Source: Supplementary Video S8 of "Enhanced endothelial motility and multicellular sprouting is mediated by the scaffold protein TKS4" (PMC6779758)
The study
The authors silence Tks4, a scaffold protein known from transformed cells to organise the cytoskeleton of podosomes and lamellipodia, in primary human endothelial cells, and test cell behaviour on flat substrates and in 3D matrix.

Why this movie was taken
It is part of a sprouting assay, an in vitro model of angiogenesis, here with human cardiac microvascular endothelial cells (HMVEC-C). Cell aggregates are embedded in fibrin gel; the methods, written for the sister HUVEC assay, give medium with added bFGF, VEGF, PMA and ascorbic acid. Left panel: control siRNA (control-si). Right panel: Tks4-specific siRNA (Tks4-si). Phase contrast, 10x objective, no fluorescent marker. The round mass in each panel at 0 h is the aggregate. The black object at lower left of the left panel is not explained. Printed clock runs from 0 to 30 h, about one frame per hour. Scale bar 100 µm.

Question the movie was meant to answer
How does each aggregate and its surroundings change over 30 h, and do the two panels differ in any way?

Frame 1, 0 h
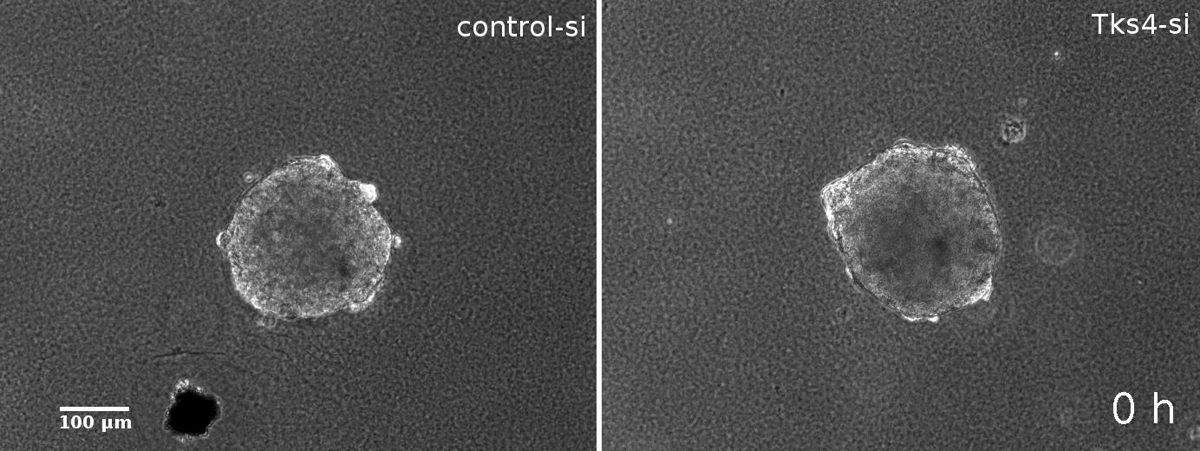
Each aggregate is a ball of cardiac microvascular endothelial cells held together by cell-cell adhesion and embedded in fibrin, a clot-like matrix that the cells can grip through integrins. In this kind of assay, VEGF and bFGF, with PMA activating protein kinase C, push surface cells to become invasive: they extend actin-rich protrusions, pull on the fibres, break fibrin down with plasmin and membrane-bound metalloproteinases, and lead followers out as multicellular sprouts. Tks4 is known from transformed cells to organise podosomes, where adhesion and matrix degradation meet, and lamellipodia. Silencing it therefore asks whether endothelial cells need this scaffold to leave the aggregate and invade in 3D.

At 0 h neither aggregate has sprouted. Both are compact and about 250 µm across, too thick for phase contrast to resolve cells inside, and the surrounding fibrin shows no cellular processes. A few rounded, refractile cells bulge from the control surface; they are probably loosely attached or not yet spread. The Tks4-si aggregate is more angular, with bright corners that could be clustered surface cells or simply its shape at embedding, and a few loose, rounded bodies lie nearby. The similar starting sizes make later outgrowth roughly comparable, though this is one aggregate per condition.

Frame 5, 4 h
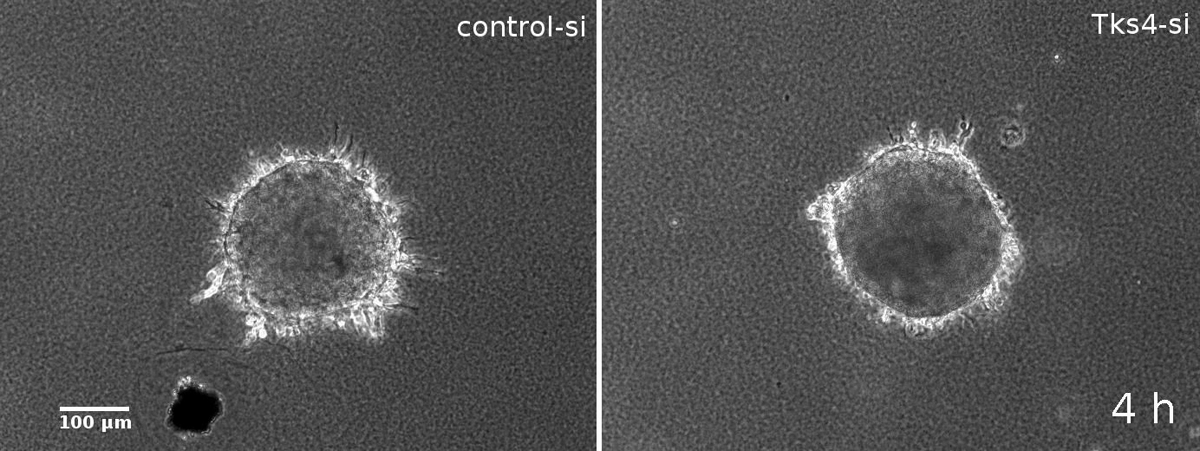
Surface cells in both aggregates have gone from resting against the fibrin to probing it, and the control cells started sooner and reach farther. By 1 h, a control cell that had been rounded and refractile has flattened and put out short spikes, which supports its having been unspread rather than dying. By 2 h thin processes stand out at several sites, and by 4 h they ring the aggregate, the longest reaching about 60 µm, with thicker cell-like projections at its lower edge. The finest lines could be filopodia or fibrin pulled taut.

The Tks4-si cells stay nearly smooth until about 2 h, then form a shorter, less even fringe, longest at the top (about 40 µm) and at one corner. Losing Tks4 therefore has not blocked protrusion here. It may slow actin-driven extension or fibrin breakdown, but incomplete knockdown or variation between aggregates could also explain the lag. Such rapid onset, with little change in core size, points to existing cells extending rather than to proliferation.

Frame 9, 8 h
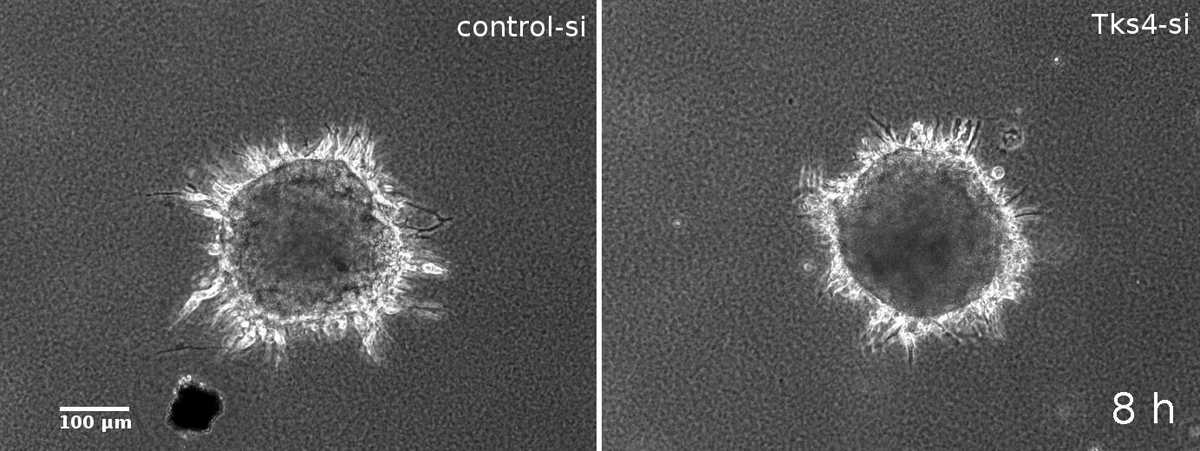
Invasion is moving from probing processes to whole cells pushing into the fibrin, further along in the control. There, elongated cells form strands wide enough to hold cell bodies, and one at the lower left now reaches about 100 µm. On the right, a fine process already about 60 µm long at 4 h fills with a cell body by 6 h, so the protrusion laid the path that the body then took. Its tip probes to roughly 95 µm, pulls back by 7 h, and the body rounds, suggesting lost grip or uncleared fibrin. Just beside it a separate, forked process appears at 6 h and reaches about 75 µm by 8 h, with two roots at the rim, as if neighbouring cells were joining one track. Bright, rounded cells along the lower edge may be partly retracting or rounding for division, which phase contrast cannot separate. The control core has become more angular, as if invading cells were pulling on their neighbours, but it has not shrunk noticeably.

The Tks4-si cells lengthen their fringe gradually, without a long pause, until processes stand around most of the rim by 8 h, the longest about 60–70 µm, roughly the control's reach at 4 h. So far this fits slower or delayed invasion better than a block. Few of their processes are yet as thick as control strands, so moving the cell body outward may be the slower step.

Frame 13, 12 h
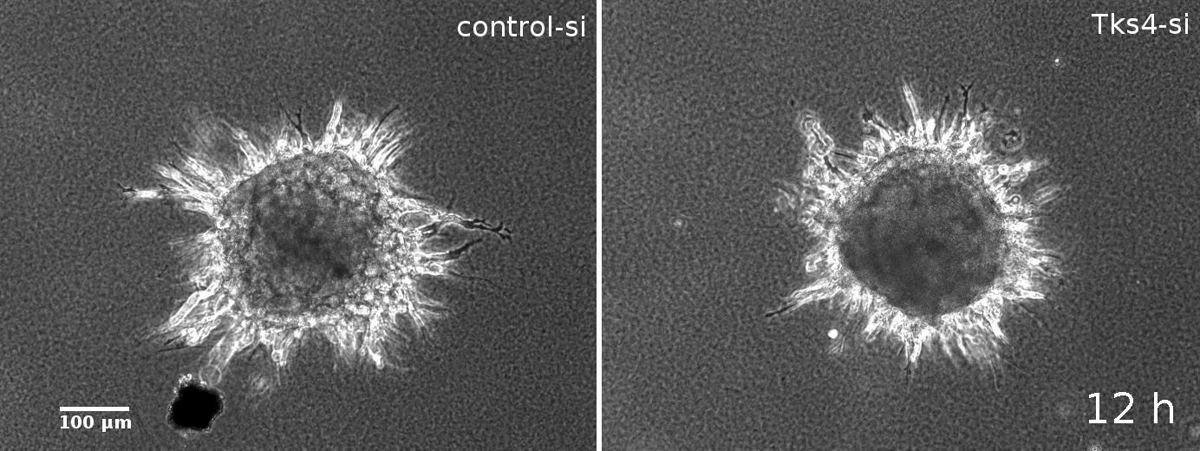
Both aggregates are now sending cell bodies into the fibrin, and the Tks4-si cells have narrowed the gap. In the control, the forked right-hand strand advances steadily, about 20 µm per hour, gaining roughly 80 µm to reach about 160 µm. Its branched tip suggests a leading cell probing several paths, and its two roots thicken, as expected if cells are entering behind the leader along a shared track. The straight cell beside it, which had withdrawn its tip, stays rounded and makes little headway, so neighbours only tens of micrometres apart differ in success, probably through local grip or fibrin clearance. Other control strands lengthen and thicken. By 11–12 h, rounded cells become distinguishable across the control's outer core and its edge blurs, so surface cells are probably loosening from one another, although rounding from stress or death is possible.

The Tks4-si cells push out a broad projection at the upper left by 9–10 h, and by 12 h their longest strands reach about 100–130 µm. Several are now as thick as control strands, which weakens my suggestion that moving the cell body is the slower step. Their reach resembles the control's at about 10 h, favouring delay over arrest, while their core stays smoother and more compact.

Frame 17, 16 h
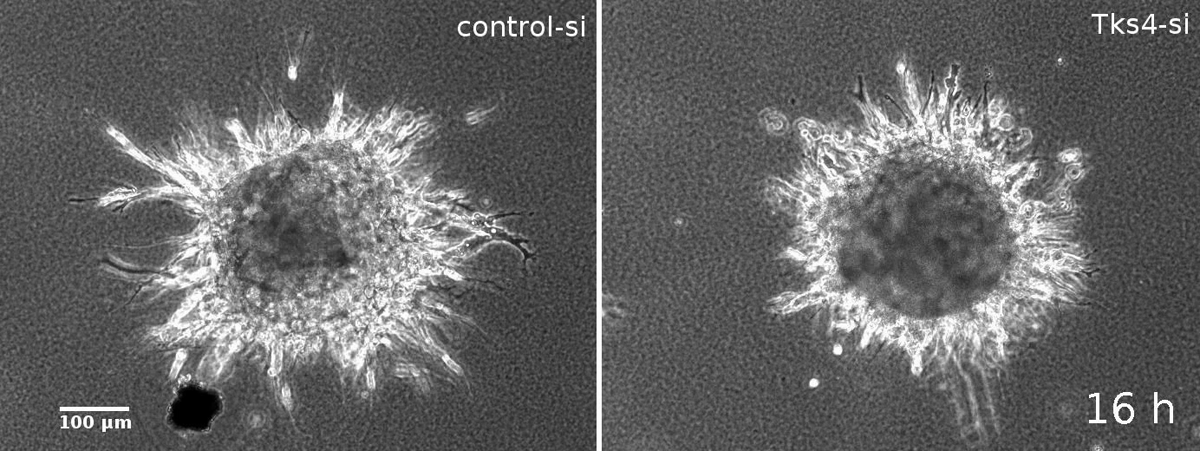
The control aggregate is dispersing into the fibrin: its strands lengthen on most sides while loosened cells spread from the core. The upper-left strand gains roughly 90–100 µm and its left-hand neighbour about 70 µm, while the right-hand leader slows, adding only about 30 µm, so advance remains uneven. Single cells also begin to leave. One at the top, still part of the fringe at 14 h, has pulled free by 15 h with processes pointing outward, a migrating cell that has given up its neighbours. Another lies beyond the upper-right fringe, though its link may be out of focus. The dense centre shrinks as the granular rim widens, which fits interior cells being freed to follow.

The Tks4-si cells invade less evenly but release single cells at almost the same time: a bright cell separates at the upper right by 15 h. The upper-left projection resolves into two rounded bodies, through division, stress or poor grip, and one lies clear of the rim by 16 h. A faint pair of parallel strands at the bottom extends to about 170 µm, so long-range invasion is possible after silencing. Beside it, a fine process lengthens until 15 h and is gone at 16 h, a probe withdrawn before any body followed. Elsewhere most gains are modest. Their core becomes mottled but stays compact, so cells are leaving the rim without visible loosening of the interior.

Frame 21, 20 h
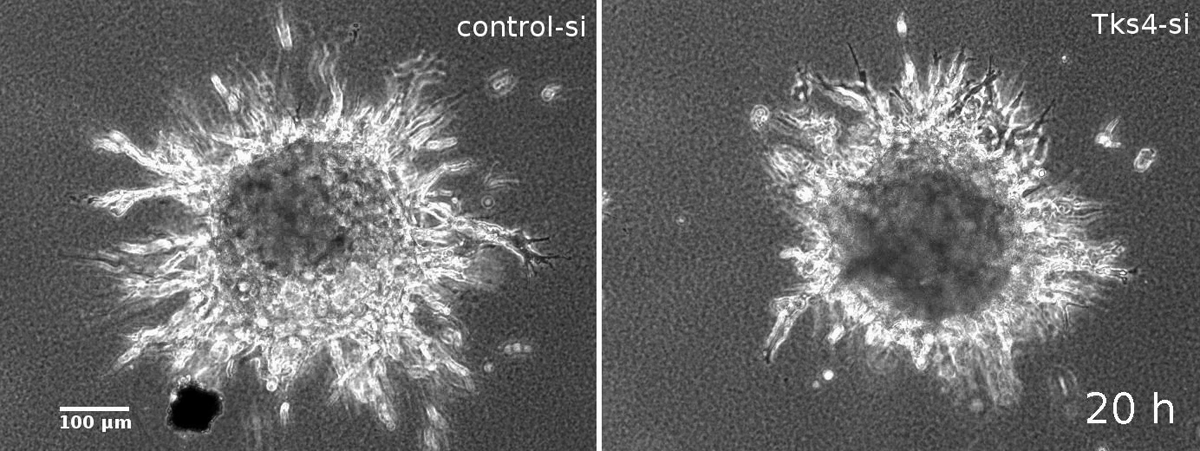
Both aggregates are now releasing single cells as well as extending strands, and leaders can lose ground even in the control. The single cell above the control moves about 60 µm outward, mostly in the last hour, and more isolated cells appear at the upper right and lower right. On the right, an elongated cell pulls clear of the rim by 19 h, then stretches outward again, as a cell would when gripping fibrin afresh. The right-hand leader speeds up again, adding about 50 µm, largely as a fine leading process. The upper-left leader advances about 30 µm by 18 h, then pulls back roughly 40 µm by 20 h and thickens, as if its front grip failed and the body contracted. The dense core retreats from the lower side as loosened cells fill the space.

The Tks4-si cells advance too: the top cell gains about 40 µm by 17 h and then slows, and the lower-left and right strands lengthen. At the upper right, the detached cell and a rounded one that left beside it travel about 55 and 100 µm outward, changing shape as they go, so rounding there need not mean stress or death. The long bottom strands disappear between 18 and 19 h, leaving an out-of-focus rounded body near their former tip; they may have broken, contracted or sunk out of focus. The Tks4-si core loosens along its top but stays denser, still favouring slower invasion over a block.

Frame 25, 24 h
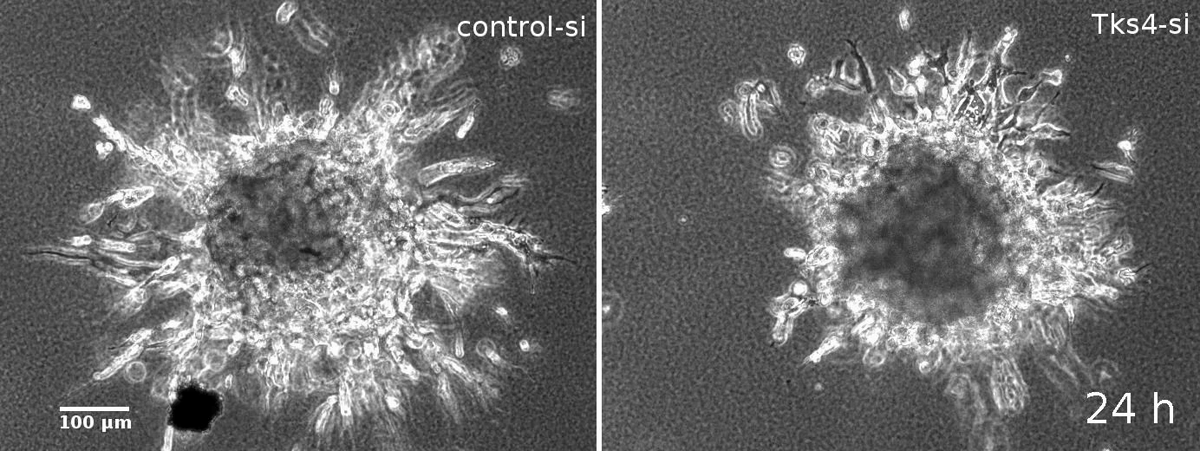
Both aggregates keep losing cells as strands and individuals, and the control's lead in reach has widened again. On the control's left, a strand gains about 50 µm. The upper-left leader re-extends roughly 60 µm by 22 h, regaining its lost ground, but by 23 h its tip cell has rounded and stands apart from the shortened strand. The leading cell has therefore lost its link to the cells behind, under traction, stress or entry into division. A neighbouring strand loses its connection to the rim by 22 h and separates into isolated cells, and elongated cells pull free at the right, so some cell-cell links are probably giving way. The granular rim also widens at the right of the core, fitting continued release of followers.

At the Tks4-si upper left, cells extend by 21–22 h, then separate from the rim as a small cluster by 24 h. Top cells lengthen, but the lower-left strand alternately extends and shortens, suggesting unstable grip. The control's upper-left leader has behaved in a similar way, so such reversals are not special to silenced cells. The dense Tks4-si core hardly changes, and the typical reach, near 150 µm against about 200 µm in the control, shows that they have not caught up. This weakens my simple-delay reading: slower outward progress fits better, though aggregate variation remains possible.

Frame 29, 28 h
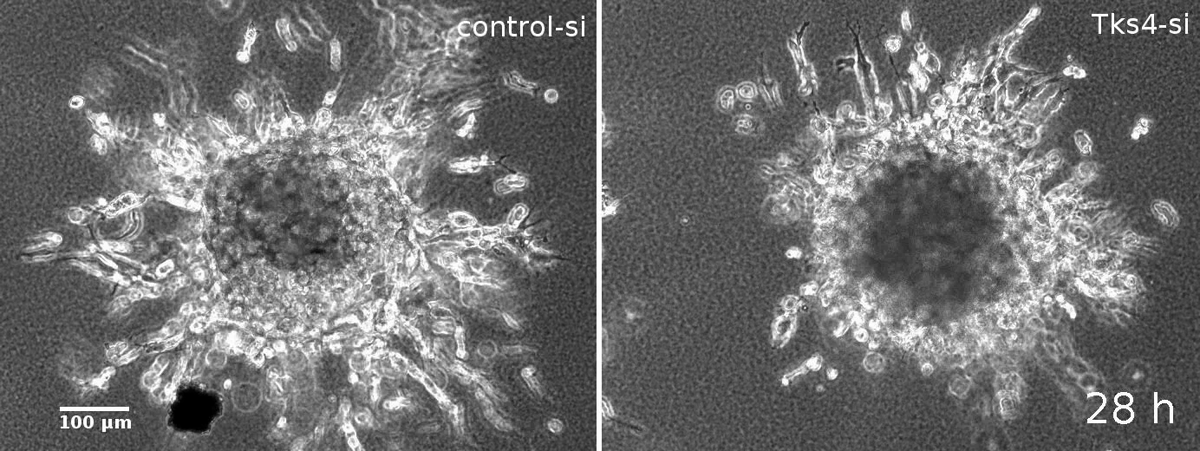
Both aggregates keep shedding cells, but their front lines advance little, so invasion is shifting from strand extension to dispersal. The clearest case is the control's upper-left strand: it loses its connection to the aggregate by about 25 h and breaks into short, rounding cells, while the cell left ahead of it stays round and almost still. Even a strand that had reached far into the fibrin can therefore fail when its cell-cell links or grip give way. The longest left and right control strands barely gain ground while thicker cell bodies appear near the left tip, as if followers were catching up with the leader. Lower-right strands lengthen, and more isolated, elongated cells lie to the right. The core resolves into rounded cells while its dark centre keeps about the same width, so the aggregate is probably thinning or loosening. The earlier shrinkage of that centre may partly reflect thinning rather than only the release of followers.

Tks4-si cells remain motile: a top strand gains about 45 µm, and single cells leave the right side. The detached upper-left cluster elongates by 27 h, then rounds up by 28 h, suggesting reversible grip rather than steady migration, although stress or division is possible. Their dense core persists, with lower-side invasion still sparse, which favours slower invasion over a simple delay. Since control strands also break up, this movie gives little ground for calling poor persistence an effect of silencing.

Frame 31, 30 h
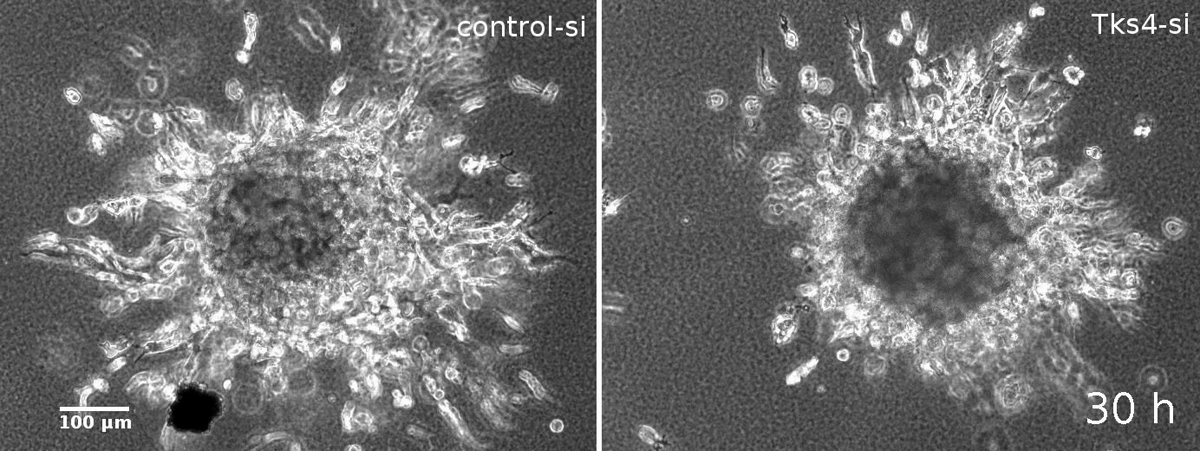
Both aggregates keep dispersing with little further outward progress, as the control's two longest strands hold their ground while several Tks4-si leaders lose theirs. In the control, the right-hand leader gains less than 10 µm and the left tip barely moves, yet elongated cells behind the left tip now form a more continuous strand, fitting followers catching up. The lower boundary of the core dissolves into separate cells, probably as adhesion to neighbours yields to traction, though the dark centre keeps its width of about 150 µm.

Among Tks4-si cells, a top strand splits by 29 h and its cells mostly round up by 30 h, while the longest upper-right strand shortens, leaving small bright bodies near its former tip. A lower-left cell stretches back toward the rim, then contracts within an hour. Weak anchorage could explain this, but stress or division could also cause rounding, and rounded remnants of the control's upper-left strand show that control cells do the same.

Over 30 h, Tks4-si cells still invade and detach, but start later, reach less far overall and retain a wider dense core of about 210–220 µm. This supports slower, shorter-range invasion; whether it is also less persistent is uncertain, and one aggregate per condition cannot establish the cause.

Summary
Endothelial cells in fibrin invade by gripping fibres, extending actin-rich protrusions and, as known from other work, clearing a path with plasmin and metalloproteinases [PMC4973926]. Both aggregates began smooth and about 250 µm across. Control surface cells spread and sent out processes by 1–2 h, ringed the aggregate by 4 h and formed cell-thick strands by 8 h. Tks4-si cells stayed nearly smooth until about 2 h and lengthened their fringe gradually to ring most of the rim by 8 h, but had comparably thick strands by 12 h. Single cells came free of both rims from about 14–16 h, so detachment was hardly delayed. Control leaders reached roughly 250–300 µm beyond the original edge, then mostly advanced little after 24 h, while cells behind them kept spreading and some strands broke up. Most Tks4-si strands stayed shorter, and several retracted or broke up. The control's dense core narrowed from about 190 to 150 µm, mainly between 10 and 20 h, probably through loosening and thinning, while the Tks4-si core stayed near 210 µm.

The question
Both aggregates turn from compact balls into invading strands surrounded by dispersing cells. The Tks4-si aggregate differs by degree: its cells start later (4 and 8 h), nearly catch up in typical reach at 12 h, then fall behind again (16 and 24 h; at 30 h about 145 against 210 µm), and leave a larger dense core. They still protrude, invade and detach, so silencing did not abolish sprouting here. A late start fits the poor spreading of HeLa cells lacking Tks4 [PMC3160312], but the cause is not visible. The companion HUVEC movie (Video S7) shows the same short early processes and larger remaining core, though its Tks4-si aggregate was larger from the outset. The movie shows the changes over time clearly but answers the comparison only partly: it has one aggregate per condition, knockdown cannot be seen, and starting shape, depth or fibrin could contribute. Some strands lie out of focus and some control cells reach the field edge, so reach is approximate.

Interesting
First, leaders reverse and fail in the control too. Its upper-left leader pulled back about 40 µm at 18–20 h, re-extended about 60 µm by 22 h, then lost its tip cell, and its strand broke up by 26 h. The forked right-hand leader instead advanced steadily at about 20 µm per hour from 8 to 12 h, with two roots joining one track. Grip, fibrin clearance or support from followers may decide which strands last. I am confident of the movements, not their cause. Labelled fibrin, traction imaging and protease inhibitors would test it.

Second, the control core dissolves unevenly, mostly from its lower and right sides, leaving an off-centre remnant by 20 h that then keeps its width. Local traction or weaker cell-cell adhesion could release cells there, though thickness and focus may mislead. Confidence is moderate; confocal stacks with VE-cadherin and nuclear labels would help.

Third, isolated cells round up, and some Tks4-si cells alternate between elongated and round. Poor anchorage is possible, but control cells round up too and two detached Tks4-si cells travelled about 55 and 100 µm in 4 h, so a Tks4-specific grip defect is doubtful. Confidence in the cause is low. Tracking with actin, histone and caspase reporters, plus siRNA-resistant Tks4 rescue, would separate grip failure, division and death.

